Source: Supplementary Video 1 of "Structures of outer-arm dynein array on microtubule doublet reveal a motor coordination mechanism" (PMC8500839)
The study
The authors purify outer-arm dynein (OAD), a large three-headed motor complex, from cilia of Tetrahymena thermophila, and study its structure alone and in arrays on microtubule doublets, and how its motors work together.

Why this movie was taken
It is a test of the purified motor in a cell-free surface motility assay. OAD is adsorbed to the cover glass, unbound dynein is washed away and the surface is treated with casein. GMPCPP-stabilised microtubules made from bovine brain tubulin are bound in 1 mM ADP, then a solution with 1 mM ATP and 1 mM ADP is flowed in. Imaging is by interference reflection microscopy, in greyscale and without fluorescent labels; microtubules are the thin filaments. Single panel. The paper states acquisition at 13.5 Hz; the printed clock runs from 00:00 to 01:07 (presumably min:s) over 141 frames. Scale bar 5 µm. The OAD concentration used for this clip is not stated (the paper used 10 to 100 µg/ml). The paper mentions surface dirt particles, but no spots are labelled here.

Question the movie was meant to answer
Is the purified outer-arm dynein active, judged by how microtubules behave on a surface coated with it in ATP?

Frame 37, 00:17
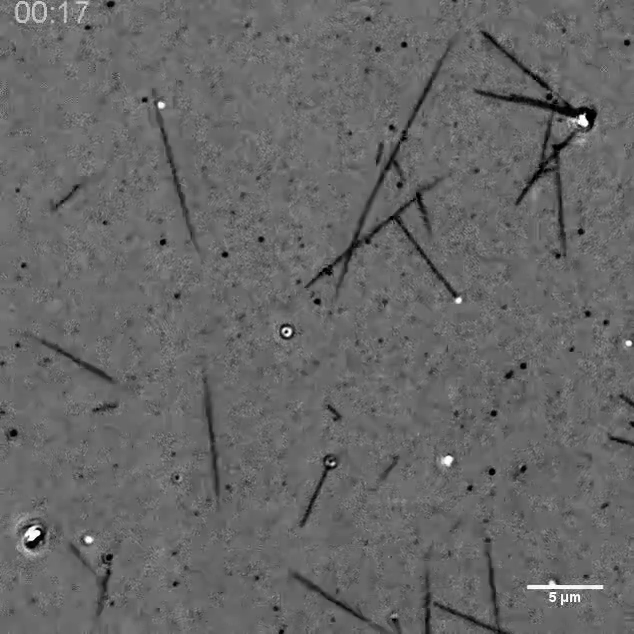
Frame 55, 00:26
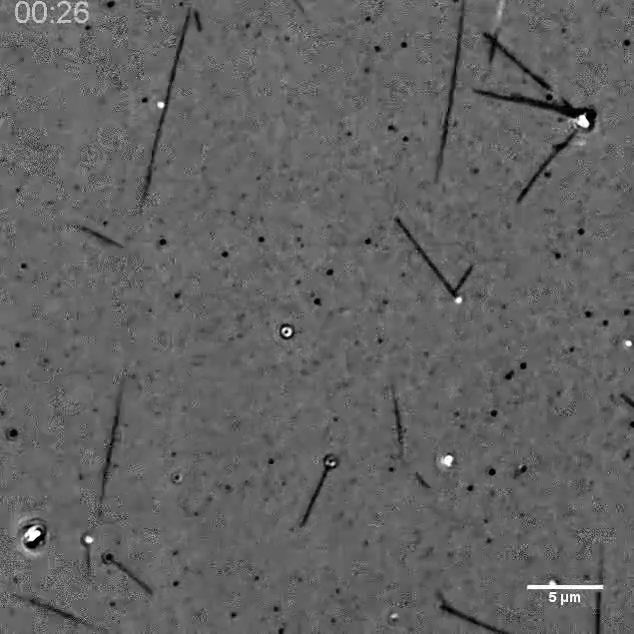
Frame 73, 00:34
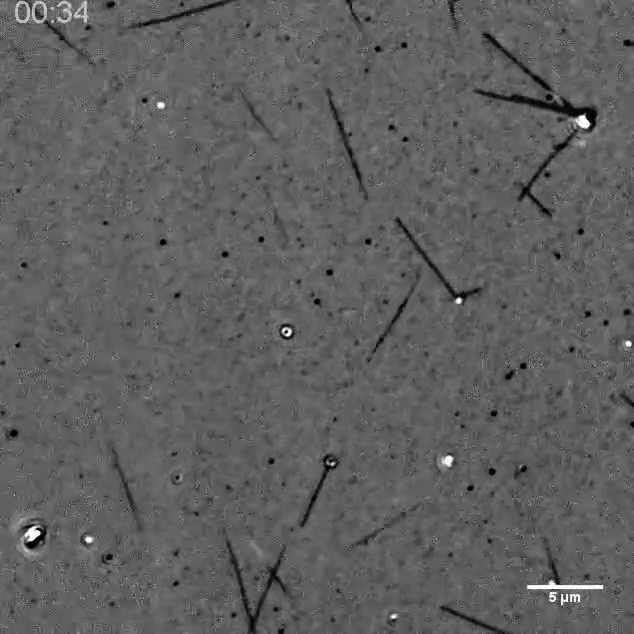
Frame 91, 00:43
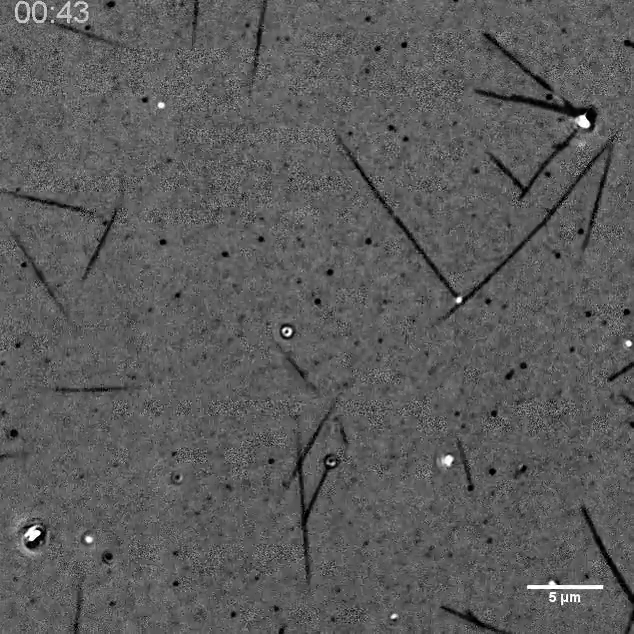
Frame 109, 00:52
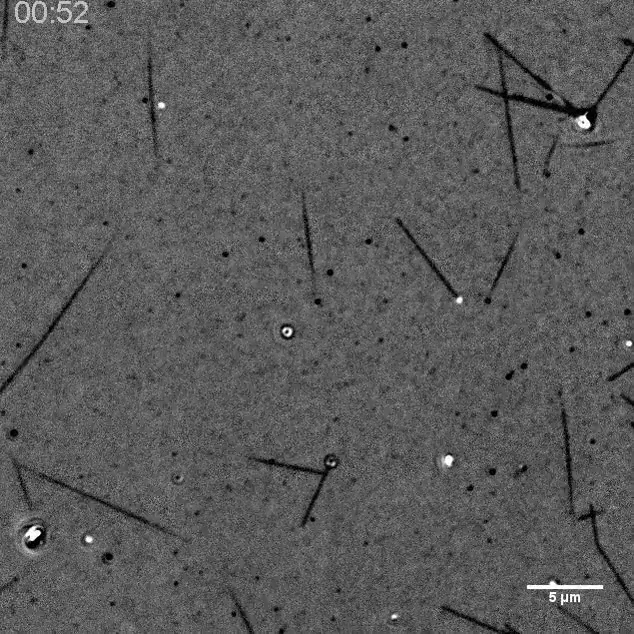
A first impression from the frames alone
Short microtubules stall across captives with one end levered off the glass. Seen: at frames 53 to 57 a short filament across the upper captive has a dark part on one side and a bright part on the other. The notes describe the same arrangement for a short filament at the lower captive, which stays about 8 seconds with its front bright, then slides through by frame 91 once its front is dark. Similar bright stretches lie beside the lower captive at frames 1 and 5, and beside a glider crossing at frame 61. In interference reflection, bright segments probably mark a raised section. Inference: a captive acts as a fulcrum, so a short stiff filament keeps heads on its rear only, and it resumes when its front drops into reach. Long filaments would bridge the step with many heads on both sides. The repeats make this a candidate rule for crossing failure rather than a single oddity.

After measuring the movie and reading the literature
Microtubules stall at crossings with front raised
In one movie, four moving microtubules stood still across a stuck one and a fifth slowed down, each with its front apparently lifted off the glass, and in two of the five the front was clearly back down before the rear moved on.

What could not be tested comes first: the frames are 0.48 s apart, heights are uncalibrated and nothing was perturbed, so cause is open.

Microtubules glide over outer-arm dynein and often meet others stuck to debris. Most cross quickly. The first reader noticed that some stop across a stuck filament, dark on one side and bright on the other. That is real, in four stalls and one slowed crossing at three stuck filaments.

At the upper captive a filament arrives at frame 48, and from frame 52 to 59 its rear edge is fixed. A 1.5 µm stub stays dark and the part ahead is bright. At frame 60 the front is dark along the same line while the rear edge is still in place; at frame 61 the filament has gone. At the lower captive another creeps, nearly stops by frames 74-75, turns bright in front from 76 to 89, is dark in front with an unchanged stub at 90, and has advanced by 91. Two filaments present from the first frame, and one slowed at the bottom captive, show the same pairing. None of the five leaves with its front bright; in two the front is clearly dark before the rear moves; in one it has only stopped being bright; in two both changes fall in one frame step. One front shows dark-bright-dark banding, as expected of a tilted filament in interference reflection. I infer that bright parts are raised fronts of the same filaments.

The lever rule survives only in part. Affected filaments are not specially short (3.4 to 8.6 µm in the four stalls). Lift is not needed for a stall: three parked filaments show no bright part, and a dark crosser is slow in frames 100-103. Lift does not ensure a stop: the bottom filament advances throughout, and the upper one moves during its first bright step. The lower filament nearly stopped before brightening, and its front dimmed at frame 88 without release. By the paper's own length curve a short driven stub should still move. A snag at the crossing that breaks and frees everything at once is therefore about as likely as landing as the release step.

The paper uses the video only to show activity, and excludes collision errors; Fig. 1 and Extended Data Fig. 1 plot velocities. The nearest work opened measures heights of gliding microtubules on kinesin; pinned microtubules and dynein crosslinking are related. What remains new is five crossings on outer-arm dynein from one movie, a modest mechanical detail of the assay with no shown bearing on cilia.

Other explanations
1. Snag at the crossing (dynein or debris bridging the filaments, or a rigor head under the stub); the raised tip is a consequence and both end when it breaks. For: B nearly stops before brightening; A and B stop almost completely although the paper's curve gives about 1-2 µm/s near 2 µm length (Extended Data Fig. 1b); parked filaments without lift. Against: front dark with rear in place in 2 of 5, but only within one frame step. About 45%, as likely as the landing account; may combine with it.
2. Weak drive of a short stub alone. For: creep in B, slow advance in F; velocity falls with length. Against: near-zero speed in A and B. About 30% as a contributor.
3. Separate particles, codec or background ghosts. Against: collinear, 5-14 frames, polarity flips in place. About 3%.
4. Crosser runs under the captive. Against: the crosser's front is the bright part and the captive stays dark; not directly tested. About 10%.
Percentages overlap because the rivals can combine.

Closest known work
Nearest opened: PMC6510761 (passages): fluorescence-interference heights along gliding microtubules on kinesin, and tip search for the next motor. Same: height contrast and engagement of motors. Differs: kinesin; no crossings or stalls in passages read.
PMC9719553 (opened, passages): tip-pinned gliding microtubules buckle. Same: halted front with driven rear. Differs: tip stuck, not lifted.
PMC3762337 (opened, passages): cytoplasmic dynein crosslinks microtubules and pauses in overlaps; supports the snag rival.
PMC8500839 (opened, passages): same movie; length-velocity curve, no crossing analysis.
PMC11451753 (opened, passages): interference reflection of microtubules; nothing on raised ends returned.
PMC4569553 (not opened; abstract only): interference contrast of gliding microtubules on kinesin and dynein.
Left as new: five crossings on outer-arm dynein with raised fronts, two resolved as front down before rear movement.

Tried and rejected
Bright-blob detection against the global median was swamped by background decline, noise and the moving aggregate; normalised and local-median versions found the known events plus f30, f42-44 and f60-61, but missed dim frames of B and C. The flank counter recovers A and B as long events but also static captive changes, so gives no reliable crossing rate. Length dependence not fitted: five events, one cut by the frame edge. 'Short filaments' and 'lift explains crossing failure' rejected as rules. Heights not calibrated. Free gliding speed not measured systematically. A check failed on an import error; search 37 was refused, so the literature search is limited.

